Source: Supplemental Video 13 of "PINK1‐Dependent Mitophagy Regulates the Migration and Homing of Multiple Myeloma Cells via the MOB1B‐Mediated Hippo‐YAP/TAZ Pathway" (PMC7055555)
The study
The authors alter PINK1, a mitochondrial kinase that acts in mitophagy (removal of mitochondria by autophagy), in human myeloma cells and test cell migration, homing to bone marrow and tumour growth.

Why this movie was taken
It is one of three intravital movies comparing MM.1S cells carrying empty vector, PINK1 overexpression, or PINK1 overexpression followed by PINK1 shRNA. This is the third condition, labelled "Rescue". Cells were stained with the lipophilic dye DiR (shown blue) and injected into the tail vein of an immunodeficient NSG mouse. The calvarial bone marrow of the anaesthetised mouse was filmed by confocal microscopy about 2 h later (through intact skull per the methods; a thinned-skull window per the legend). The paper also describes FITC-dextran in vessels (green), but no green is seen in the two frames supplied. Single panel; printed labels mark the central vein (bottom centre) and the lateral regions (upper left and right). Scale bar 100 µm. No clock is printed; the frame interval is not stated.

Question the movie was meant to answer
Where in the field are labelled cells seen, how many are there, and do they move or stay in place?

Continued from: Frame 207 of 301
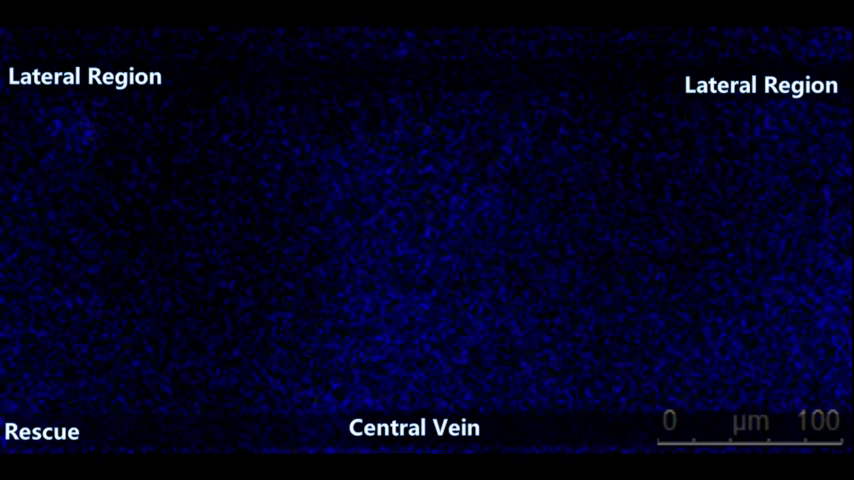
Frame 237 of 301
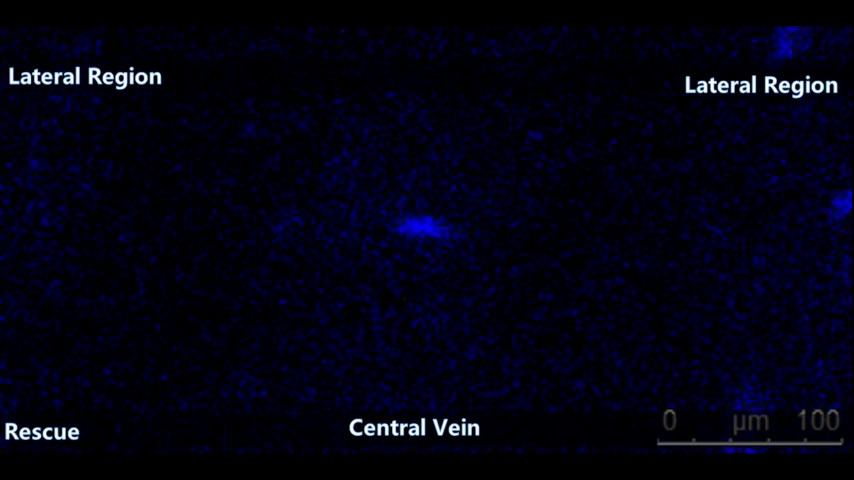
The myeloma cells along the side opposite the formerly crowded one stay lodged while the marrow finishes its jump and passes through the imaging plane. Three DiR-positive sites there emerge faintly, fade together to haze as the background rises a second time, then return. The upper two lie about 30 µm apart across the field and 86 µm along it, the same spacing as the earlier patch and the spot beneath it. They are therefore most likely the same two cells, carried about 110 µm away from the central-vein label in all. Their shared recovery within a few micrometres fits refocusing, not release and new homing. The third, nearer the central-vein end of that lateral region, has no clear earlier match.

Two other bodies, each seen once in line with the central-vein label, are probably cells passing in blood: a streak about 25 µm long early on, and in the last view a much brighter body about 35–40 µm long but only 12–15 µm tall, with a dim tail on one side. The upper lateral cell is not flattened, so tissue squeeze is an unlikely cause. Refocusing onto an elongated group is possible, and one view shows neither direction nor arrest; persistence at this site would argue for lodging.

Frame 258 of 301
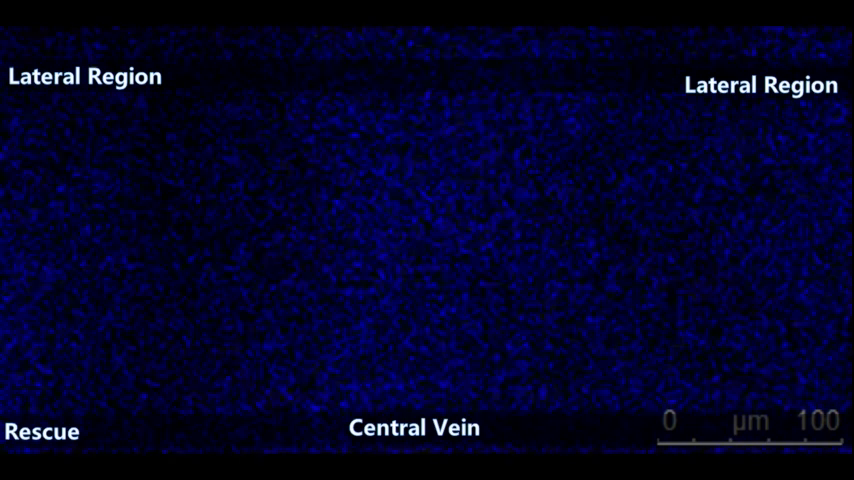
Two populations of myeloma cells probably share this marrow: a few lodged, others carried past in blood. The bright midline body is gone by the next view, which argues against stable arrest there. An even brighter body about 50 µm wide, cut off by the field edge, then appears farther from the central-vein label; it could be a cluster or a cell smeared by motion. A thin 20–25 µm streak and a short spot follow at separate sites, each seen once, so I cannot join them into one path. All four lie in the strip in line with the central-vein label, where the earlier single-view bodies also appeared, so the central vein itself is the likely route.

Meanwhile the two upper lateral cells hold their sites, and the lower one persists as haze. A faint spot inward of the formerly crowded side recurs within about 6 µm over several views before fading, perhaps a defocused lodged cell.

Finally the remaining lateral cells vanish together as the background brightens about threefold. This is the same brief brightening seen roughly every 45–52 frames, in new images each time, so another breath carrying the marrow through the plane explains it better than release. This empty field is not a homing count.

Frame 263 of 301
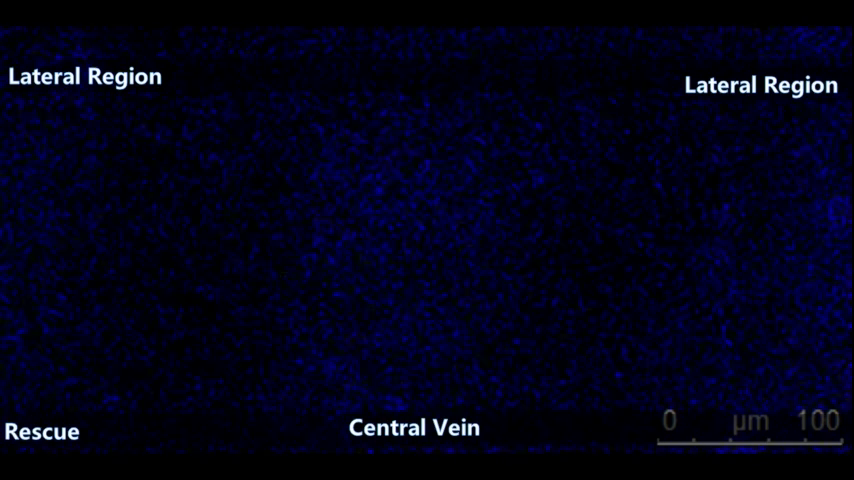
No myeloma cell can be identified with confidence in this stretch of marrow, which is probably still coming back from a breath. Only two real updates occur. In the first, the diffuse signal thins between the midline and the flanks, leaving a broad, grainy band above the central-vein label. It has no cell-sized core, so I read it as scattered or out-of-focus light and noise, not as cells gathering by the vein.

In the second, the whole background darkens, as it did after each earlier excursion, and two faint hazes remain: one about 15 µm wide at the outer edge of a lateral region, the other roughly 65 µm inward. The outer one lies close to where a lodged cell stood before the brightening and could be that cell returning to focus. Both barely exceed the speckle, however, so they are candidates only. Sharpening in place would favour continued lodging; until then this near-empty view measures neither release nor homing.

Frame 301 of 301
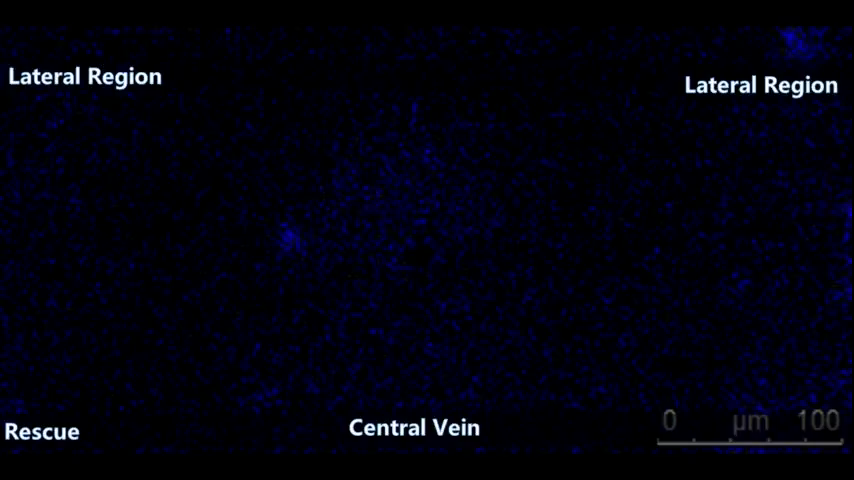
At least two, probably three, myeloma cells remain lodged in this stretch of marrow, while others still cross it in the central vein. The outer-edge haze noted last time brightens in place first as the background darkens, as expected for a cell refocusing; its inward companion never sharpens, so I drop it as a candidate. A DiR-positive cell at the upper margin of the same lateral region and a fainter one between the opposite lateral region and the midline then stay close to their sites, mostly within about 5 µm, with no directed path, while the speckle changes. That supports retention, though the time is unknown. The outer-edge cell shrinks to a flickering sliver, more likely clipped by the margin or defocused than released.

Against these cells, four DiR-positive bodies each appear in one view only, in line with the central-vein label: a bright one about 26 by 20 µm, two flattened streaks about 15 and 27 µm long, and, beside the label itself, a very bright body trailing more than 50 µm along the vein's probable course. That last shape could be a cell or cluster travelling with the scan, but one view cannot show direction.

By the end, a few faint cells persist and none visibly crawls. Shifting tissue and depth make counts unreliable, and without visible vessel dye their position inside or outside sinusoids is unknown. Whether lowering PINK1 reversed homing cannot be judged from this movie alone.

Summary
Myeloma cells injected into blood can lodge in skull marrow. In other work CXCL12 from marrow stroma draws them in, and integrins such as VLA-4 help them adhere (PMC7104491). These MM.1S cells carry PINK1 overexpression plus PINK1 shRNA; DiR marks their membranes, not PINK1 activity or mitophagy. About two hours after injection, seven or eight DiR-positive spots gathered in one lateral region (frame 1). Lodged cells then kept their spacing while the tissue moved beneath the field: about 100 µm away from the central-vein label (frames 12–17), over 100 µm sideways (frames 32–60), and about 110 µm away from the label again (frames 198–217). One pair stayed roughly 46 µm apart whenever both could be seen, from about frame 8 to frame 172, and another pair kept its spacing through the last jump, which fits attachment or wedging. Every 45–52 frames the background briefly brightens and cells fade and return at their sites. The images are new each time, so this is real movement through depth, most likely breathing. Between these excursions, nearly thirty bodies seen in one view each crossed a strip about 150 µm wide in line with the central-vein label (frames 49–293), most likely cells circulating in the central vein. By frame 301, two faint lodged cells remained clear. Each image is held for two or three frames and the interval is unknown, so real durations and speeds cannot be given.

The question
Partly answered. Lodged cells lie mainly in one lateral region at first, with two or three faint candidates opposite (frame 1). After the slide, labels no longer mark the same lateral tissue, and usually two to four lodged cells are discernible, sometimes none (frames 68, 118, 258). Those that can be followed stay in place relative to one another; no convincing crawling appears. Moving cells are the brief bodies in line with the central vein, each gone by the next view. The falling count reflects tissue shifts and depth and does not show release. In the companion movies, the empty-vector field also shows many brief bodies along its midline, over forty by the same measure, whereas the PINK1-overexpression field shows essentially none that stand clear of the speckle. That direction fits a rescue, but with one movie per condition, a different magnification and different contrast it does not prove one. Total number and position inside or outside small vessels remain unresolved without vessel dye and stable depth.

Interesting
1. The cells begin crowded on one side. Sinusoids there might display more adhesion molecules or CXCL12, or simply receive more blood. I am confident of the crowding, but not of its cause, because depth could differ across the field. Whole-calvarium z-stacks with vessel dye, flow mapping and E-selectin or CXCL12 staining, in several mice, would test this.

2. Some myeloma cells seem still to circulate at about two hours. Confidence is moderate to high that the brief bodies are real: they are far brighter than speckle and confined to one strip. That they flow in blood is inferred, because no track links successive views. Fast vessel line scans with vessel dye and timed blood counts would test it.

3. DiR-positive bodies range from about 10 to 50 µm (small spot in frame 112; body cut by the field edge in frame 241). Large ones could be clusters, which might lodge by wedging; small ones could be debris or host phagocytes that took up dye. Confidence is low because motion, scan direction and defocus alter size. A genetic reporter, nuclear and viability dyes, and macrophage labelling would separate these.

